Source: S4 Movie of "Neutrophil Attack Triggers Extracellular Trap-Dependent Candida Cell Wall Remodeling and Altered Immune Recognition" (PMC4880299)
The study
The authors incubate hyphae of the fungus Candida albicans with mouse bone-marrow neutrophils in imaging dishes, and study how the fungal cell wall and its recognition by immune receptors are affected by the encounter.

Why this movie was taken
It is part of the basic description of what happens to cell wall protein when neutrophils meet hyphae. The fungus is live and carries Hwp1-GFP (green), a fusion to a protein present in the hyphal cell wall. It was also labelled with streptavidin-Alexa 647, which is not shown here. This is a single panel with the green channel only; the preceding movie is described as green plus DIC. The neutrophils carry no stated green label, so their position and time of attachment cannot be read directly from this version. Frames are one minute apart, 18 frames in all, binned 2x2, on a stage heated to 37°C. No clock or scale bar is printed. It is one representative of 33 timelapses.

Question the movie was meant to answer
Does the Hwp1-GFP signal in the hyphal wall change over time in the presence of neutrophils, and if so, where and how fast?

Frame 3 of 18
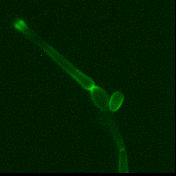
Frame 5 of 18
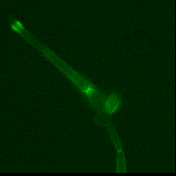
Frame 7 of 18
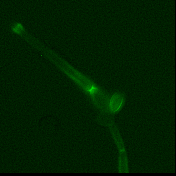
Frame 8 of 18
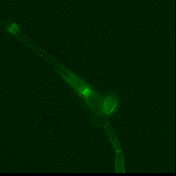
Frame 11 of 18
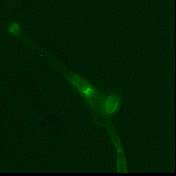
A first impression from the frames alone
Hwp1-GFP is lost as a travelling front behind an advancing neutrophil. Seen: the shaft is outlined by Hwp1-GFP through about frame 4. It then darkens progressively from the distal part toward the base, leaving only a short labelled segment by frame 10. The oval cell, junction and second filament stay clearly visible. From the notes' companion transmitted-light view, the front trails the neutrophil's leading edge. Established: a GPI-class wall adhesin is covalently anchored and should not vanish within minutes without attack. Inference: a short-range neutrophil activity cuts Hwp1 or destroys GFP fluorescence. This largely answers the experiment's own question, so the front-like progression is the more unusual part.

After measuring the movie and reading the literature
Fungal wall protein fades where a neutrophil crawls
On one fungal filament, a fluorescent wall protein fades one to two minutes after a white blood cell slides over it, so along the middle of the filament the dark zone follows the cell and stops where the cell stops.

The first reader's front is real, but only along the middle of one hypha. With the hypha straightened and its green signal normalised to untouched parts of the same fungus, half-loss runs in order at 9 of 9 positions from 65 px to 25 px above the basal junction, at frames 6.05 to 9.03. Over the whole shaft the order is weak (r=-0.46), and in the dim distal third it is reversed. Several contacts are seen there at frames 3-6, so it is not one sweep from the tip.

The loss is not bleaching: at frame 10 the attacked shaft has 21% of its frame-4 signal and the unattacked base 86%. Focus does shift at frames 5-14, but the junction star stays at 0.98-1.12 in the same measurement.

The companion movie shows the same cell in transmitted light. By frame 6 a neutrophil wraps the shaft, then extends toward the base and rounds up. Its near edge leads the fluorescence edge at frames 6-7; the two meet by about frame 10 and stay there. Delay from cover to half-loss is 1.4-2.4 minutes where measurable, 4 of 9 positions. The edge by eye and by threshold differs by about 15 px at frame 6.

The tip patch is not spared. It falls to half by frame 8, partly after the cell covering it has left, holds while bare, and falls again under a second neutrophil. The neighbouring shaft does likewise. That is two sites on one hypha.

Local loss at neutrophils is seen in 3 of 3 attacked hyphae, but one carries Hwp1-GFP and two carry streptavidin; a travelling front is seen in 1 of 3.

The paper reports the main result. Figure 1E appears to be this cell at frames 4-7, with unattacked and neutrophil-free controls; its fixed box averages over the front. My similar box gives 60% at that time, like the pooled value, and 21% three minutes later. Figure 5 shows that UV-killed hyphae lose streptavidin too. For streptavidin the paper finds NADPH oxidase dependence and no need for the major serine proteases.

Seen: local, ordered mid-shaft loss trailing a neutrophil. Inferred: contact-limited activity with a short delay. Untested: whether Hwp1 is cut away or its GFP destroyed. What remains beyond the paper is kinetic detail from one hypha, so interest is low.

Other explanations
1. Photobleaching or focus: tested, rejected as main cause. Base 86% against shaft 21% at f10; junction star 0.98-1.12 across the focus shift and simulated blur costs at most 6% at the tip. Under 0.03.
2. Optical shadowing: tested. Signal is 0.92-0.97 at s 30-40 in f6 where the threshold calls cover (cover there is uncertain by eye), and 0.37-0.41 in bare shaft. Slight shadowing is present (signal dips just below zero under the cell). Under 0.05.
3. Reversible acid quenching of GFP: no recovery in bare tip or bare s 65-85 over about 3-4 frames; streptavidin-Alexa 647 is lost in the 2 sister hyphae. No pH measurement exists. 0.08.
4. Oxidative destruction of the chromophore with Hwp1 in place (0.4) versus removal of protein (0.45): cannot be separated; needs anti-Hwp1 staining or inhibitor runs on this strain.
5. Active fungal removal: not needed for streptavidin (UV-killed, 1 of 1 movie opened; n=27 in Fig 5C); untested for Hwp1. 0.05.
6. A process spreading past the cell: the edge stays at s 23-24 for 9 frames. Under 0.03.
7. Several neutrophils in turn rather than one sliding cell: one-minute gaps leave identity uncertain at f3-6; likely true for the distal shaft and tip, which would explain the reversed order there.

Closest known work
Nearest: PMC4880299 (opened; source). Same phenomenon, same cell, with controls. Left over: order along the mid-shaft, the delay, and behaviour after T+2, from 1 hypha.
PMC5897098 (opened in passages): macrophages form open tubular phagosomes on C. albicans hyphae with an actin-cuff diffusion barrier. A possible reason for a sharp boundary; other cell type, and wall-protein loss was not seen in the passages read.
PMC12256248 (opened in passages): neutrophil swarming on hyphae; cites the source; wall-protein loss not found in passages read.
PMC8534323, PMC5613151: search abstracts only, not opened.

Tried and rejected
A single ordered front from tip to base: rejected, r=-0.46 over s 25-90; my first submission quoted only the s 25-65 value. Front ahead of or beyond the cell: not seen. Travelling front in S1/S2 and S7/S8: not seen, 0 of 2; the DIC texture measure there also picks up the hypha itself, so footprint edges and lag could not be measured. Normalisation as cause: rejected. Blur as cause of tip loss: rejected. Lag at s 45-65: not measurable. Inhibitor and neutrophil-free tests on Hwp1-GFP: cannot be run here.

